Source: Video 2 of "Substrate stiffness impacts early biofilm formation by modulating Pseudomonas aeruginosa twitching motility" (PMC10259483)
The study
The authors image the rod-shaped bacterium P. aeruginosa (strain PAO1) in microfluidic channels, on glass and on hydrogels of different stiffness, and study surface motility and early colonization. One form of motility they study is twitching, which is powered by type IV pili.

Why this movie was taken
It illustrates the image processing used to follow single bacteria, here on a glass surface under controlled shear flow of medium. The caption does not name the strain; it is probably wild-type PAO1. Left: registered phase contrast images (no fluorescent label), with green dots added by software at the centre of mass of each cell detected after segmentation. Right: the tracks of the detected cells on a white background, also with green dots; track colour reflects the final length of the track, not a biological signal, and the colour scale is not given. One image per minute for about 90 min; the printed clock (hours:minutes) runs from 00:00 to 01:29. Each image appears about twice in the file. Scale bar 20 µm.

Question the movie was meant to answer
Can individual bacteria on the surface be detected and followed over time, and what paths do they take?

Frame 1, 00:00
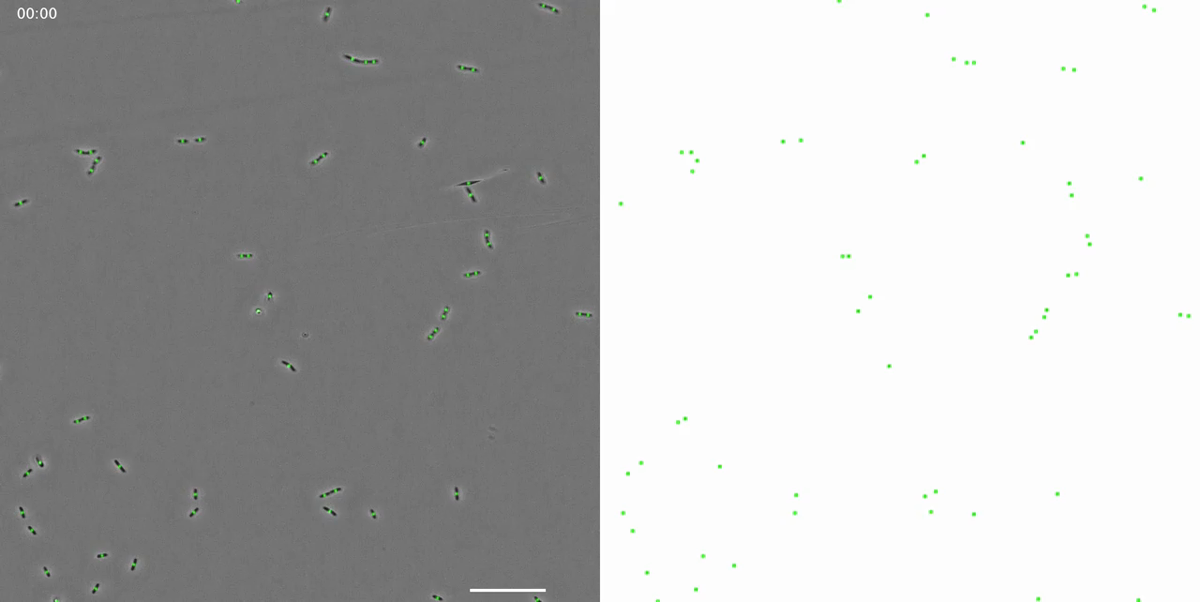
These are single *P. aeruginosa* cells in the first stage of colonizing glass: rods a few micrometres long, attached one by one while medium flows over them. From other work, a rod on a surface extends type IV pili, mainly from its poles. The pilus tips stick to the substrate, and retraction motors pull the fibres in and drag the body forward in short jerks. Adhesion has to be firm enough to resist shear and transmit that pull, yet release often enough for the cell to advance. Growth and division meanwhile add cells in place. The recording asks how each bacterium's path comes out of this mix of pulling, sticking, dividing, and possibly detaching or being pushed by flow.

At the start the surface is sparsely occupied, with 58 marked centres on only a little over 40 separate bodies across a field roughly 160 µm wide, and no microcolonies. The difference comes from long, pinched rods that carry two or more marks, probably cells already constricting. Other cells lie end to end or in a bent V, which suggests sisters from recent divisions, so the population is probably already growing. Most rods lie flat; one compact, bright-centred body near the middle may be a cell standing on its pole. Rod axes point in many directions, so shear has not visibly aligned them. With no tracks yet, this frame cannot show who is moving.

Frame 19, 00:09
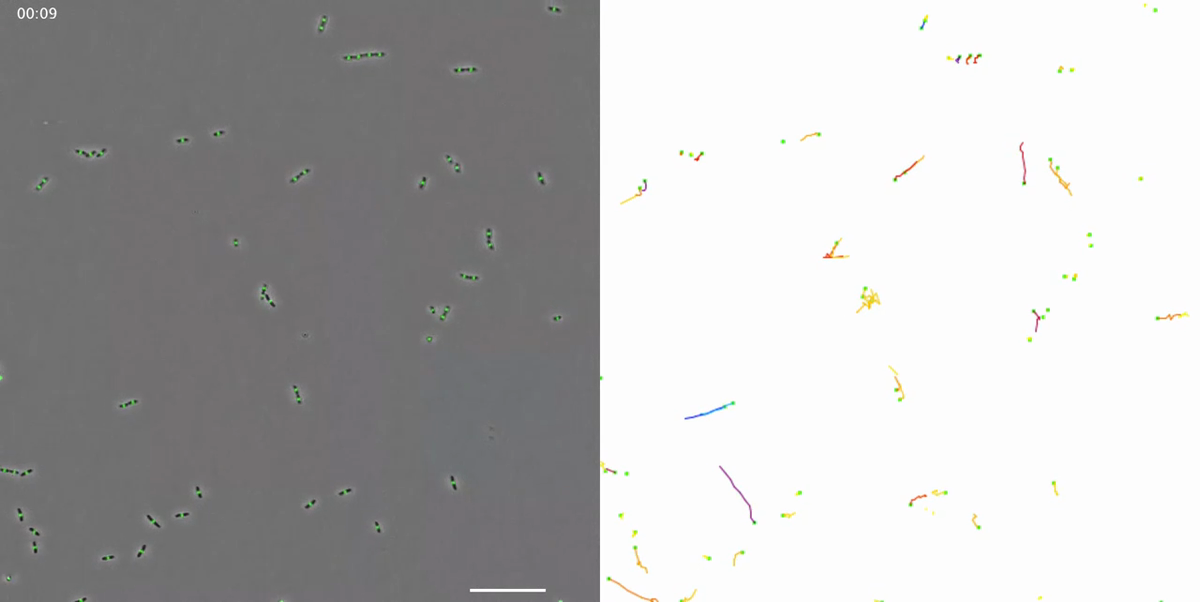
The colony is splitting into movers and stay-putters, and the movers look like twitching cells. Two rods beside the lower-left group travelled about 14 to 18 µm along their own long axes, roughly 1.5 to 2 µm/min. Others crept toward different sides, so flow alone cannot be carrying them. Pole-biased pilus retraction is the likely motor, though pili are invisible here. Near the right, several pairs barely shifted, probably held by adhesion or lacking effective pull.

Attachment is also reversible. One arm of the lower-centre V vanished between 00:03 and 00:04, probably detaching into the flow. The longer rod it left behind then resolved into two cells that moved apart, fitting sisters finishing separation.

In the central group, cells became compact and bright-centred at 00:04, then lay flat again. This supports the earlier guess of pole-standing; their tangled tracks show that tilting and pivoting also shift a cell's centre without carrying it far.

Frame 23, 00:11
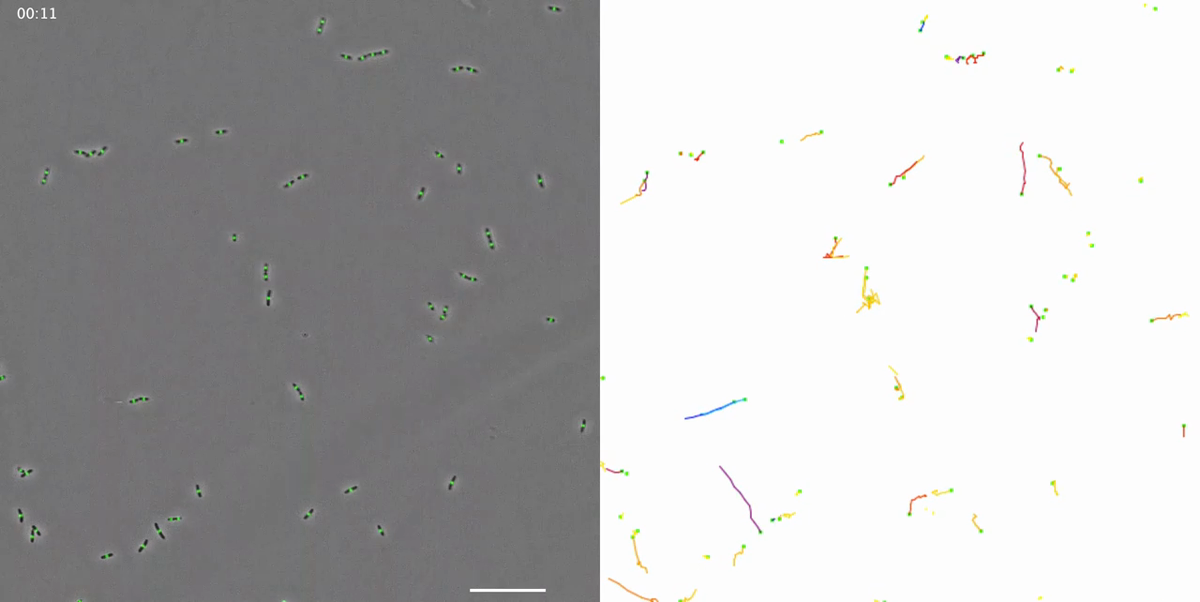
Twitching is now pulling clusters apart as well as moving individual cells. In the central group, a still-joined pair moved about 5 µm away from its partner, and the gap opened mainly between 00:10 and 00:11. The leading cell of the upper-right pair also moved off while its partner stayed near its place, and one end cell is loosening from the long chain at the top. Division probably made these neighbours, but movement this fast must be pulling, not growth, most likely by pilus retraction.

The two fast movers kept their course at about 1.5 µm/min, so their propulsion persists. One looks segmented, probably sisters still attached, which suggests that dividing cells can keep twitching.

Motility also brings cells together: a rod in the lower-left group advanced about 3 µm into contact with its neighbour. A new cell by 00:10 near the right edge either landed from the flow or crawled in, while a compact body in the lower-left corner vanished, possibly detaching.

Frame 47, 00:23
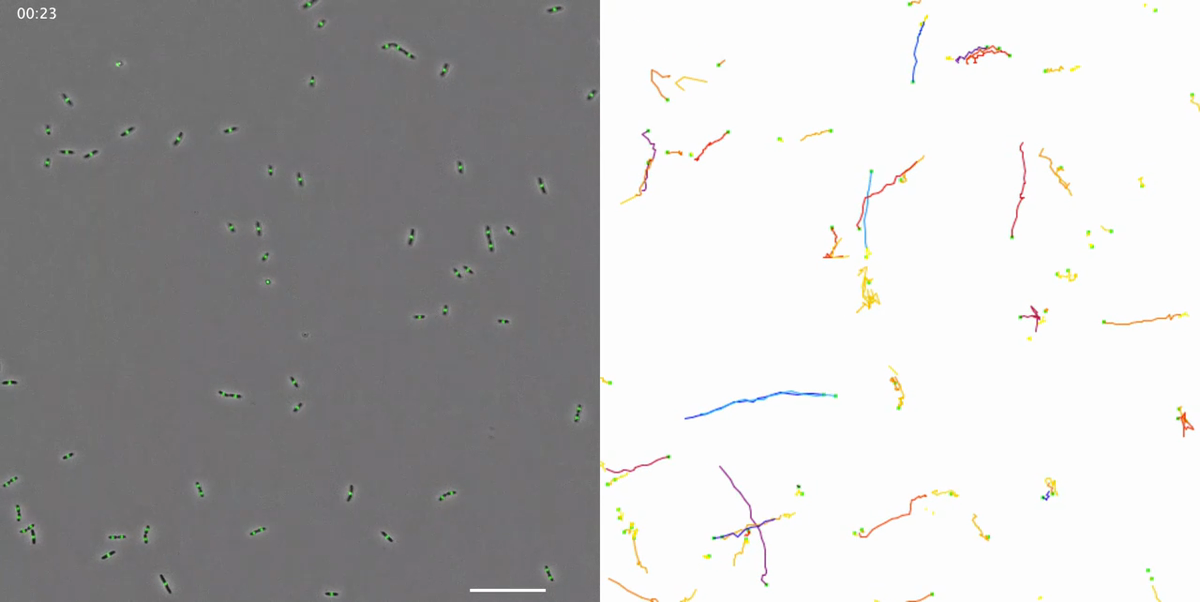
Division is now turning sitters into movers: sisters separate, and often only one twitches away. In the central group the joined pair resolved into two cells by 00:15. One stayed, while the other pulled about 20 µm toward the top by 00:23, roughly 2 µm/min. A pair at the top edge likewise sent one cell off about 15 µm while its partner stayed close. So mobility is a changeable state, probably set by pilus activity and how firmly each body sticks.

The central mover slid past an oncoming rod around 00:19, and both kept going. Opposite headings within a few micrometres argue strongly for self-propulsion over drag. The long mover covered another 24 µm still segmented, so attached sisters can travel as a unit.

The lowest central cell tilted up at about 00:17 and became a compact, bright-centred spot, probably standing on one pole. Cells that appeared at upper left by 00:13–00:15 were too far from the edge to have crawled in, so they probably landed from the flow.

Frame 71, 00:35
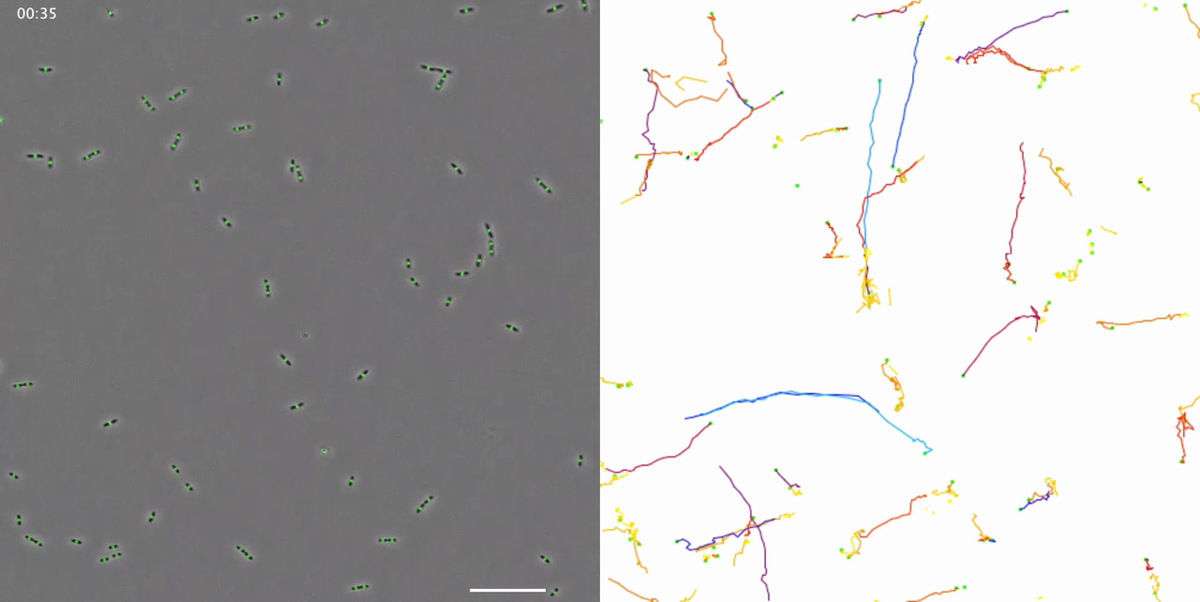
Twitching cells keep switching state: sitters start, movers pause to divide, and attachment can fail, now apparently at moments of contact. A short rod on the right, which had only jittered in place, set off after 00:25 and curved about 20 µm with no division visible, so pilus pulling or grip probably changed in the existing cell. Conversely, a travelling rod nearby slowed and by 00:35 had resolved into two cells in a bent V, probably sisters folding apart.

The long segmented mover was still whole at 00:26, when its front reached a stationary rod; a minute later both halves had left that spot. The track links one half to a compact, upright body roughly 10 µm ahead that then nearly stopped, and the other half was lost. That step is several times faster than earlier twitching, so the cell may have slipped in the flow before regripping, unless a newcomer landed there. In the centre, a descending rod ran into the short sister that had stayed behind; they touched at 00:28, and at 00:29 only the rod, now pinched, remained. The push may have dislodged the short cell.

Higher up, two oppositely headed cells passed each other, both near 2 µm/min, again favouring self-propulsion; the descending one then met a stationary neighbour. The previously upright cell below lay flat by 00:28, crept several micrometres with one more tilt on the way, and disappeared by 00:35, so lying flat did not secure it.

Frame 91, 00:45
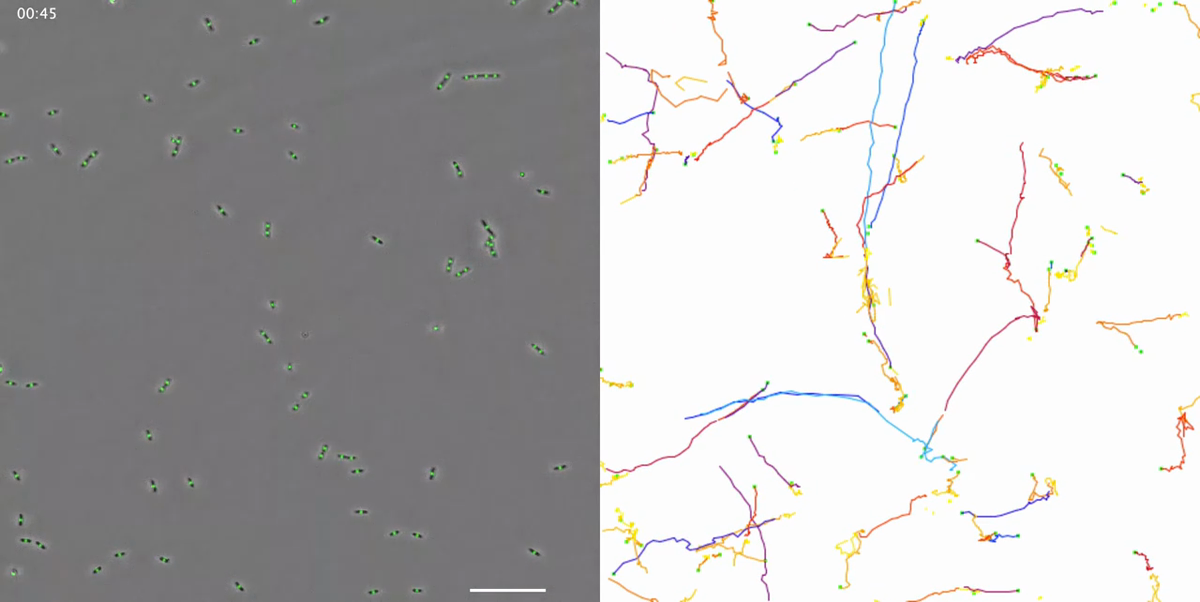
Division keeps supplying movers, and sisters now choose separate courses. The bent-V pair on the right split: one sister headed back toward the top, while the other crossed to a new site about 13 µm away and became compact by 00:43, probably standing on a pole. Another pair lower down, separated by 00:36, diverged too, one going about 14 µm and the other about 7 µm. Each daughter probably builds its own pulling pole.

The upright body that may be the long mover's surviving half did not stay nearly stopped. It crept roughly 8 µm by 00:41, consistent with the upright "walking" known from other work (PMC5515259), though flow could contribute. By 00:43 it lay flat as a segmented rod, so upright posture is reversible. A twitching cell, itself pinched from 00:40, then reached its side after travelling about 22 µm.

In the centre, a descending segmented rod met its neighbour at 00:40 and came apart at the pinch. The trailing half backed away, while the leading half slid along the neighbour's side and had tilted up by 00:45. Sisters can therefore part in opposite directions within minutes, and contacts form and dissolve without yet holding cells in a lasting microcolony.

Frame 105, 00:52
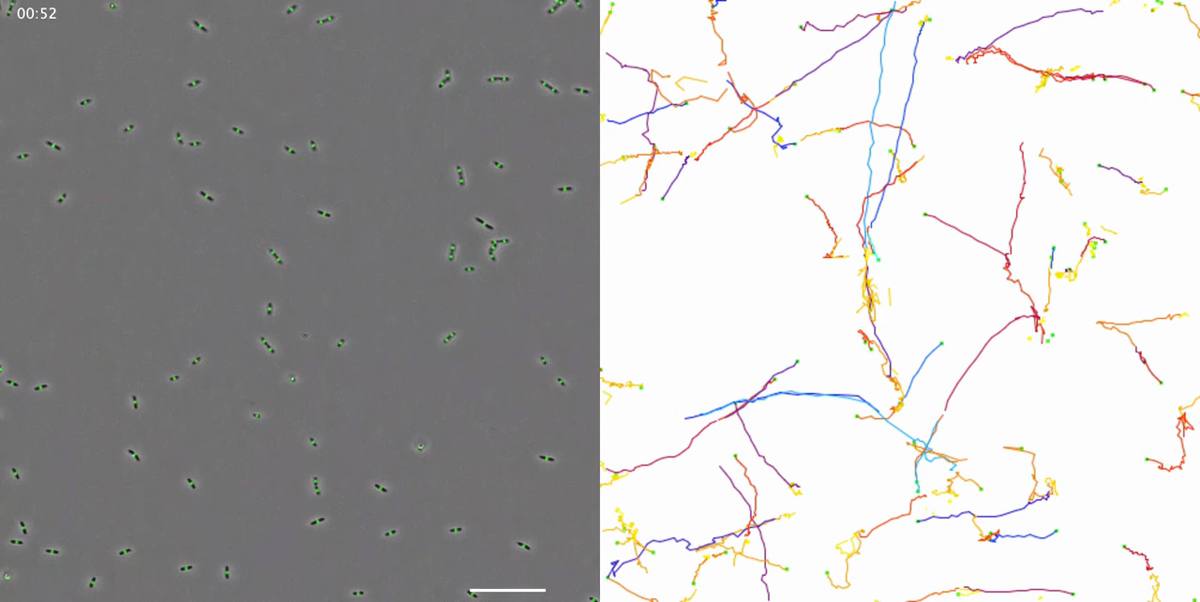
Separation now dissolves most of the central contacts, and daughters of different divisions behave differently. The three central cells dispersed: the aligned pair, probably sisters, went opposite ways. One twitched about 16 µm toward the upper right, just over 2 µm/min, while the other moved about 10 µm left and was briefly upright. The third stayed upright nearly in place, so standing does not imply travel.

A travelling rod to their left resolved into two cells by 00:48. Both daughters kept the parent's heading, but the leader pulled several micrometres ahead. Inherited polarity might explain this, though pili are unseen.

Below, the rod that had been upright and the twitching rod that reached it pivoted through a V and parted. The formerly upright one divided at 00:50 to 00:51, and one of its daughters was gone at 00:52, probably detached; the other rod moved off still pinched but undivided.

The long chain at the top, intact at 00:49, showed a gap in its middle at 00:50. By 00:51 only the rear half remained in line, with an upright body several micrometres ahead that lay flat at 00:52. The front half probably broke away and tilted, although a newcomer is possible.

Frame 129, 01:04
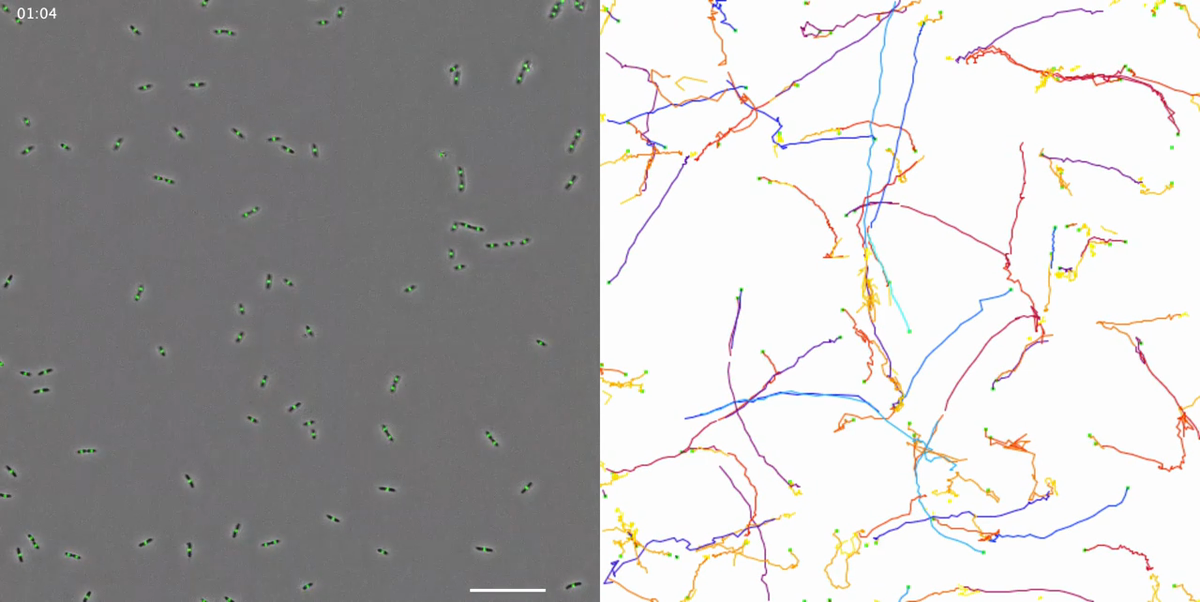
Division no longer has a single outcome: some daughters disperse, some rejoin neighbours, and some stay attached. In the central group, one segmented rod resolved by 00:54 into sisters that ended about 20 µm apart. Below it, another pair split; one sister travelled roughly 24 µm away at 2 µm/min, while the other moved back into contact with a neighbour. The long-range mover descending from the top slowed to little over 1 µm/min and divided around 01:00: the leading daughter continued at over 2 µm/min, and the trailing one stayed put. Perhaps only the leading daughter kept an actively pulling pole. A rod farther left became segmented yet covered about 28 µm, so division need not stop twitching.

The central upright cell lay flat by 01:00 and then moved about 4 µm. To its right, another upright body lay flat at 00:59 as a pinched rod, tilted again by 01:00, pivoted, and was flat once more by 01:03, ending about 9 µm from where it stood. Posture alone does not set mobility, and a cell close to dividing can still stand up.

On the right, elongating rods and chains remain crowded, a possible microcolony seed where growth outpaces dispersal.

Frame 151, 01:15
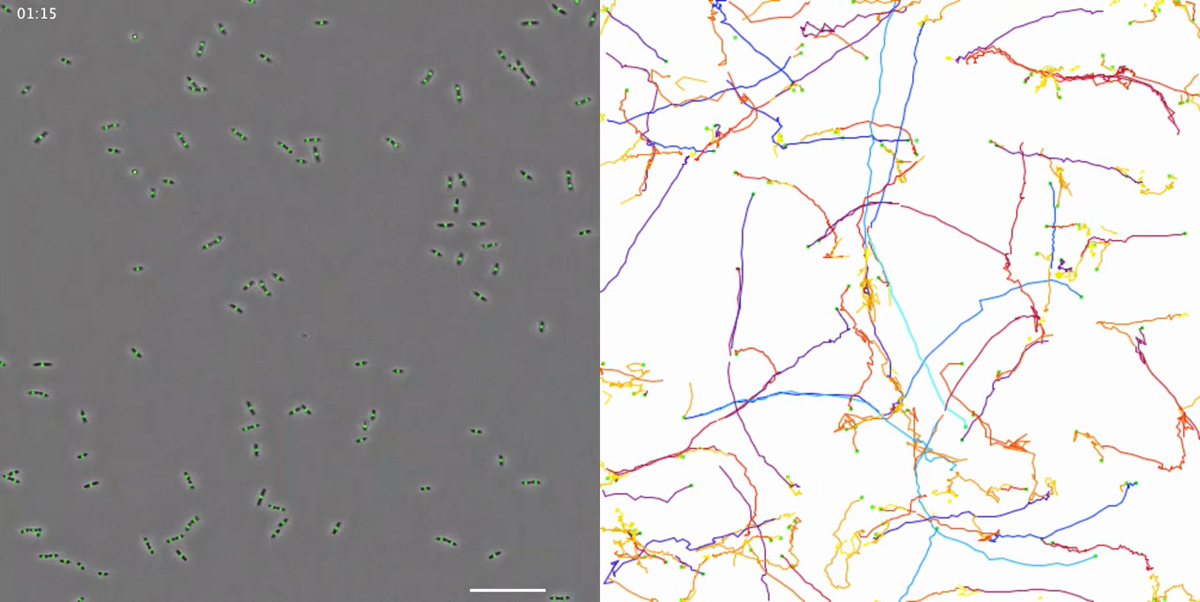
Growth accelerates, yet dispersal loosens the place where a microcolony seemed possible. Marked centres rose from about 96 to about 126 in these 11 minutes, the steepest rise so far, as many rods pinched and separated. On the right the chains have resolved into separate cells spread loosely over about 20 µm, and one moved about 15 µm toward the side edge. That weakens the microcolony guess, though most remain near one another. Staying joined was probably a stage before separation, not firm aggregation.

Division again gave unequal partners. Left of centre, a segmented rod that had travelled as a unit came apart around 01:08: one sister kept the heading and pulled about 20 µm ahead at just over 2 µm/min, while the other stopped where they parted. An upright cell above the right-hand group lay flat and then moved about 13 µm, again showing that standing is reversible.

The leader from the top covered almost another 29 µm on nearly the same heading. It slid past an oncoming rod at 01:11, reached a pair of cells and by 01:12 stood upright beside them. Another mover joined the upper cluster. Thus twitching, probably pilus-driven, both scatters daughters and assembles new contacts. Meanwhile, chains are accumulating at lower left, where division may now outpace separation.

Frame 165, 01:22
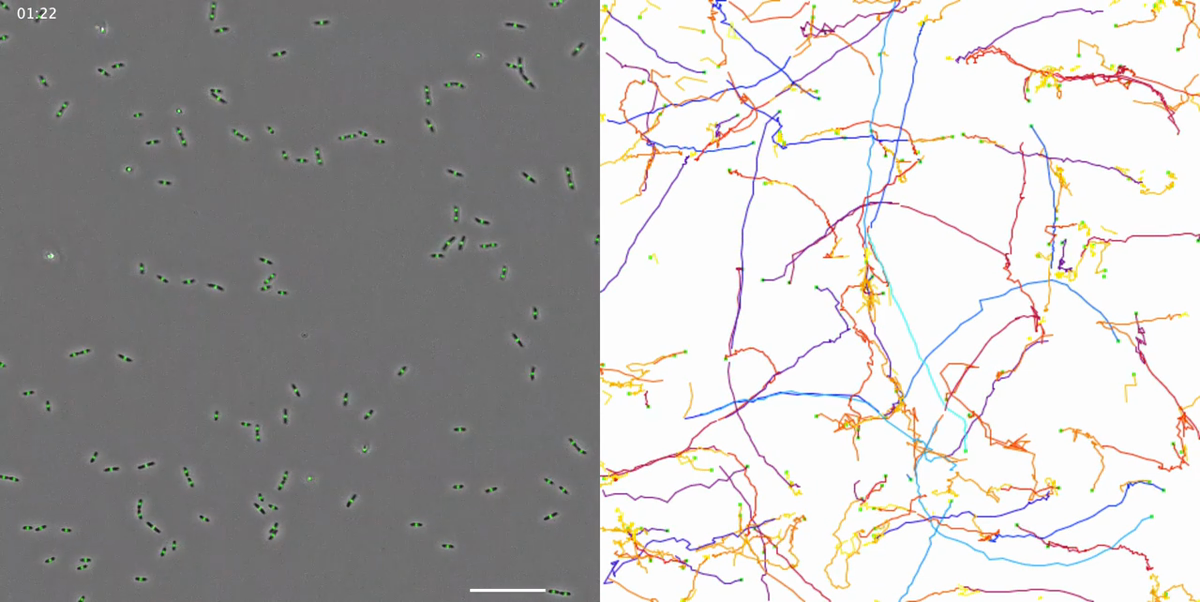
Encounters now build end-to-end rows that look like division chains, so a row need not be one family. Near the upper centre, a rod divided by 01:21, then a twitching neighbour arrived about 9 µm from another group and lined up behind the daughters. Left of centre, a segmented rod travelled about 14 µm, resolved into two cells and met another mover. The lower-left chains have partly broken up, weakening my idea that division was outpacing separation there.

Recruitment from the flow continues. A compact body appeared well inside the right edge around 01:19, lay flat by 01:21 and had shifted about 8 µm by 01:22. It probably landed pole-first and soon began pulling, although flow may have helped.

A lower-central cell approached its neighbour, then backed off about 12 µm, probably as pulling switched poles. The leader from the top stayed tilted upright and crept about 6 µm away from the cells it had met, so contact only slowed it and standing did not stop it.

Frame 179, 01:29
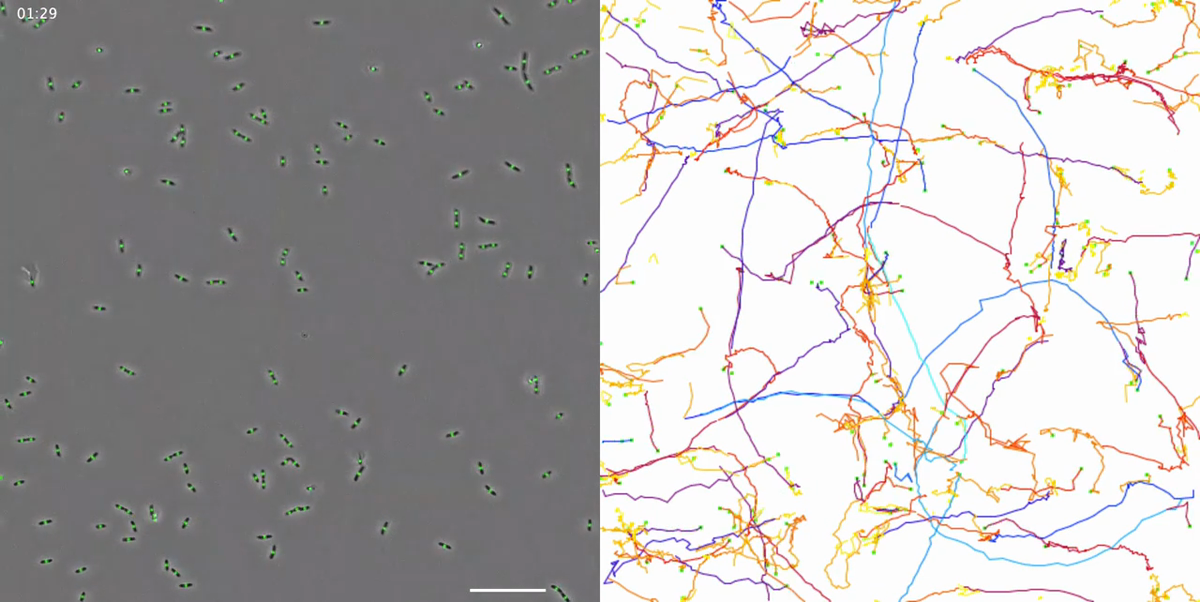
Twitching cells keep meeting, tilting and parting, so contact is still a passing state. Near the right edge, the cell that landed at 01:19 met another moving rod at 01:23, and they slid side by side. They shifted about 7 µm together until one stood up against the other.

In the lower centre, one cell stood up at 01:23, crept into its neighbour, lay flat, tilted again and was flat by 01:28. Posture can therefore reverse within a minute or two, probably as pilus pull and pole adhesion compete. The leader from the top stayed upright and nearly stopped, while another rod advanced about 7 µm to meet it.

An upper-right cell is tracked about 14 µm between 01:25 and 01:28, half of it in the last minute, ending upright. That last step is too fast for its neighbours' twitching, so a slip in the flow or a mislinked newcomer is possible.

Over 90 min, marked centres rose from 58 to nearly 150, and separate bodies from a little over 40 to about 120. Division and arrivals therefore far outweighed losses. Cells still lie scattered as singles, pairs and short rows with no dense microcolony, probably because motility spreads them about as fast as they divide.

